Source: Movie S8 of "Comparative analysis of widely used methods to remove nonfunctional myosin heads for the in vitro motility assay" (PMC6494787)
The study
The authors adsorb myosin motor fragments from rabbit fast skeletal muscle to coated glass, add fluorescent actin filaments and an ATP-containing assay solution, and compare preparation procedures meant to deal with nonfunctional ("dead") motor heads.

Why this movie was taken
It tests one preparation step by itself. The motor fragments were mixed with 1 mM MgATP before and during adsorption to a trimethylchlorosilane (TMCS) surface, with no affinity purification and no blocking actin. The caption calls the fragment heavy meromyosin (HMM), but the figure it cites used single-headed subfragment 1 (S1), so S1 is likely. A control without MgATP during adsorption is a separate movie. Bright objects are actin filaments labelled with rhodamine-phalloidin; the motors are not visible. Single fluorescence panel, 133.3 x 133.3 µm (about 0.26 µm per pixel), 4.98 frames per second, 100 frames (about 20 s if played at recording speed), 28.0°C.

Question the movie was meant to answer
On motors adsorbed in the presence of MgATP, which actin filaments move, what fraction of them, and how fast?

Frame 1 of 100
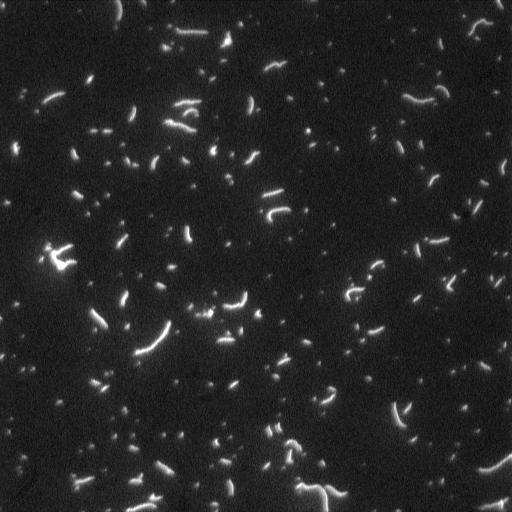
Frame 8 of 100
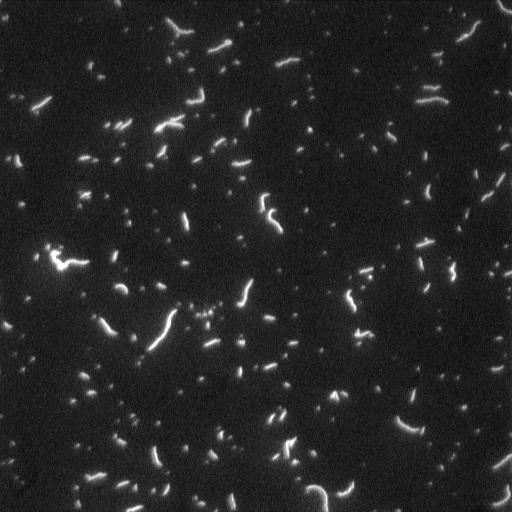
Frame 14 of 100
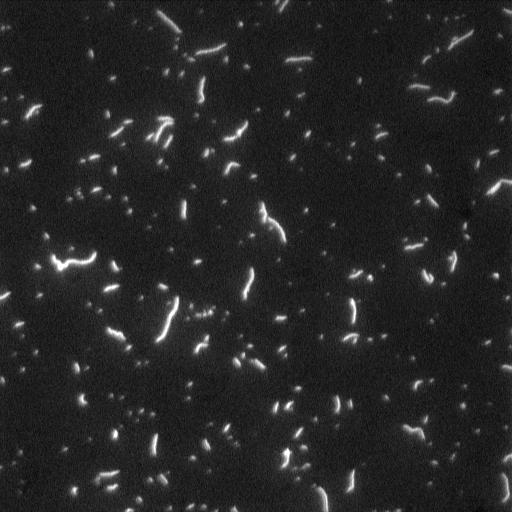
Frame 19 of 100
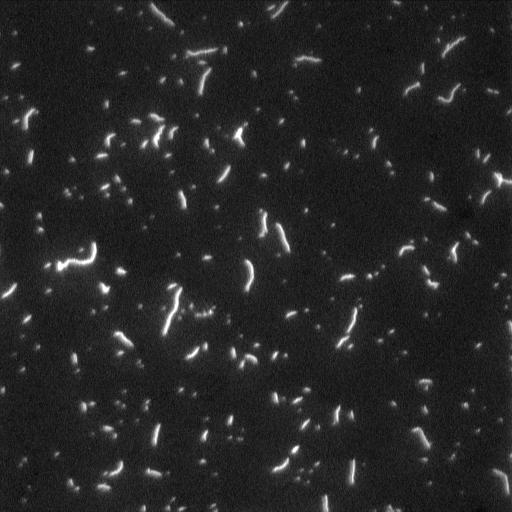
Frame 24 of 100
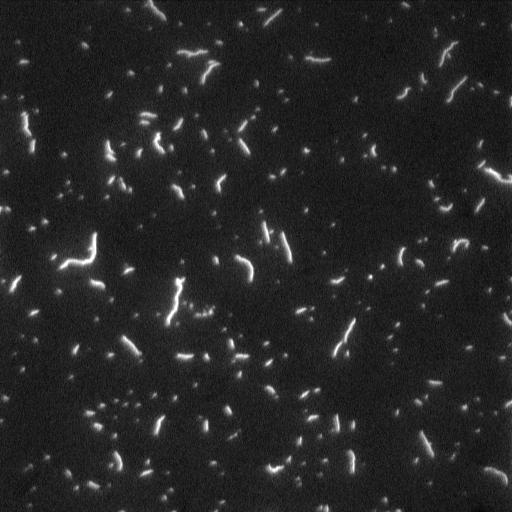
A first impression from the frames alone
Long filaments make large net turns mostly in the same rotational sense. Seen: the former clump filament heads right, then up, left, down and down-right (about frames 8-60), close to a full counterclockwise turn as displayed. The 12 µm filament goes from up-right to up, left and finally down (frames 1-100). The 8 µm filament goes up, left, then down (frames 15-63). A filament near the top edge goes left, then down, then down-right (about frames 29-57), and one at the lower-left edge turns from up to left (about frames 64-80). All five turn counterclockwise. Counterexamples exist: a filament at the bottom edge turns clockwise early (frames 1-12), and the former clump filament later bends clockwise by roughly 60° (frames 74-100). The notes treat turning as thermal steering of the free tip, which should have no handedness. Established: actin is helical, and myosins have been reported to twirl filaments about their axis. Inference: an off-axis stroke component on a surface-held filament could bias the lead sideways. The sample is small and chosen by eye, so chance is a live explanation.

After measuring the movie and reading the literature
Actin filaments on single-headed muscle myosin veer left
In both of two movies made with single-headed fragments of rabbit muscle myosin, actin filaments drift to one side (left, as displayed) by about 3 degrees per micrometre, and in none of four movies made with the two-headed fragment does the whole set of filaments show such a bias.

The first reader saw five long actin filaments turning counterclockwise and warned that this could be chance. It is not. Tracking every moving filament gives +3.19 deg/µm counterclockwise as displayed (95% CI 2.63-3.75; 349 of 507 tracks), an average circle of about 18 µm radius laid over random wandering, so nearly a third of tracks still net-turn clockwise. Counting only distinct filaments alive at one time, 103 of 136, 102 of 139 and 92 of 132 turn counterclockwise. Short and long filaments turn about equally per micrometre.

What is missing comes first: no movie offers single-headed S1 and two-headed HMM at the same speed or varies density, only two S1 movies exist, and image mirroring is unknown. Cause and mechanism are therefore untested, and 'left' holds only as displayed.

The usual artefacts fail. All eight headings turn the same way, against flow. All 16 tiles are positive. Stuck objects stay put, against field rotation. The typical small step carries the bias. Body shape bends the same way, though less (+2.09). Mirroring or reversing the movie flips the sign.

The S1 movie without MgATP repeats it, +2.93 [2.35, 3.48], 286 of 425. Four of four HMM movies show none overall: +0.09, -0.02, -0.27, +0.19. With movies as units this contrast has an exact chance of 1 in 15. The nulls are informative: S1 movies thinned to every third frame and tracked with HMM settings still give +3.23 and +2.84. A few HMM subsets just exclude zero, in both directions. S1 identity rests on speeds matching Fig. 7, since the movie legend says HMM.

My preferred reading, an inference, is that each stroke pushes the free leading tip slightly sideways; S1 passes the push on and HMM's flexible link absorbs it. The chief rival is slow sliding. Slow HMM tracks lean the same way (+1.51 [0.45, 2.52], 130 of 228) while fast ones do not (-0.14), and the slowest S1 increments turn most (+5.22). That split was post hoc and slow HMM reaches about half the S1 value, so I hold the fragment explanation at even odds.

The source paper's passages, figures and supplement that I read do not mention turning. Handed gliding is known for myosins IC, ID and Chara XI. The nearest paper, PMC12867714, uses rabbit skeletal myosin II as its nearly straight reference, 0.47 ± 8.8 deg/µm. A bias with skeletal S1 was not found in an open-access search. The decisive test is S1 and HMM at matched speed and density, with camera orientation calibrated.

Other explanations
1) Chance or selection by eye: 349 of 507 tracks, CI far from 0, second movie agrees. <0.01.
2) Flow or alignment: would turn filaments toward one axis; 8 of 8 heading octants turn CCW. <0.02.
3) Field or stage rotation: would need about 7.6 deg/s, 150 deg over the movie; stuck objects (11 in main, 6 in S7) stay in place, drift <0.5 px. <0.01.
4) Tracker bias or insensitivity to fast HMM: mirror and time reversal flip the sign; S1 movies thinned to every 3rd frame with HMM tracker settings still give +3.23, +2.84. <0.02.
5) Collisions: the median increment carries the bias. <0.03.
6) Slow sliding, drag or strongly bound heads, not fragment type: live, about 0.35. Slow HMM tracks (0.8-3.3 µm/s) pooled +1.51 [0.45, 2.52], 130 of 228 CCW; fast -0.14 [-0.35, 0.08]. In the main movie the slowest increments (0.8-1.8 µm/s, n=117) average +5.22 against +3.27 at 1.8-2.6, the direction this rival predicts. Against it: each HMM movie's slow CI reaches zero, the split was post hoc, slow HMM is about half the S1 value, and S7 shows no speed trend (+2.89, +3.03).
7) Motor density or preparation/day: not separable, about 0.15.
8) Axial rolling against the surface as the cause: compatible with the preferred reading, not separable here.

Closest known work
Nearest: PMC12867714 (passages opened; PNAS 2026). Chara myosin XI drives CW curved actin paths, 18 ± 6.3 deg/µm, tip-based and density-dependent; Chara braunii XI-3 3.1 ± 8.7. Same: handed curved gliding on a surface. Differs: rabbit skeletal myosin II is reported nearly straight, 0.47 ± 8.8 deg/µm (CW positive), as the reference; the passages read do not say which fragment. My HMM nulls agree. Left as new: a measured in-plane bias in two skeletal S1 movies.
PMC10646037 (passages opened): single-headed myosin IC corkscrews actin about its axis; cites leftward circling for myosin IC on bilayers and off-axis force by skeletal HMM/myosin II. Axial rotation, not in-plane turning by skeletal S1.
PMC10374968 (passages opened): Drosophila myosin 1D propels actin in leftward circles, 1C does not. Different myosin class.
PMC3461085 (Myo1c asymmetric motility): tried, not in the open collection.
PMC12771316 (search opening only): myosin ID gliding inside droplets.
PMC6494787 (source, passages read): does not address it.

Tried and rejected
Rejected: restriction to long filaments; dependence on MgATP during adsorption (+3.19 with, +2.93 without; one movie each); flow, stage rotation, collisions, tracker handedness, frame spacing.
Tested, weakened, not rejected: speed as sole cause.
Not testable here: absolute handedness, density, preparation, matched speed.
Measurements that cut against a clean picture: some subsets of the HMM movies have CIs that just exclude zero, in both directions: S2 at frame 50 -0.58 [-1.14, -0.06]; S1 movie at frame 20 +1.14 [0.02, 2.39]; one quadrant of S6 +0.91 [0.12, 1.76]; one quadrant of S5 -0.89 [-1.64, -0.12]. With many subsets examined some are expected, but small HMM biases below about 0.5 deg/µm are not excluded. HMM body bend is -0.45 to -0.87 in all four, every CI including zero.

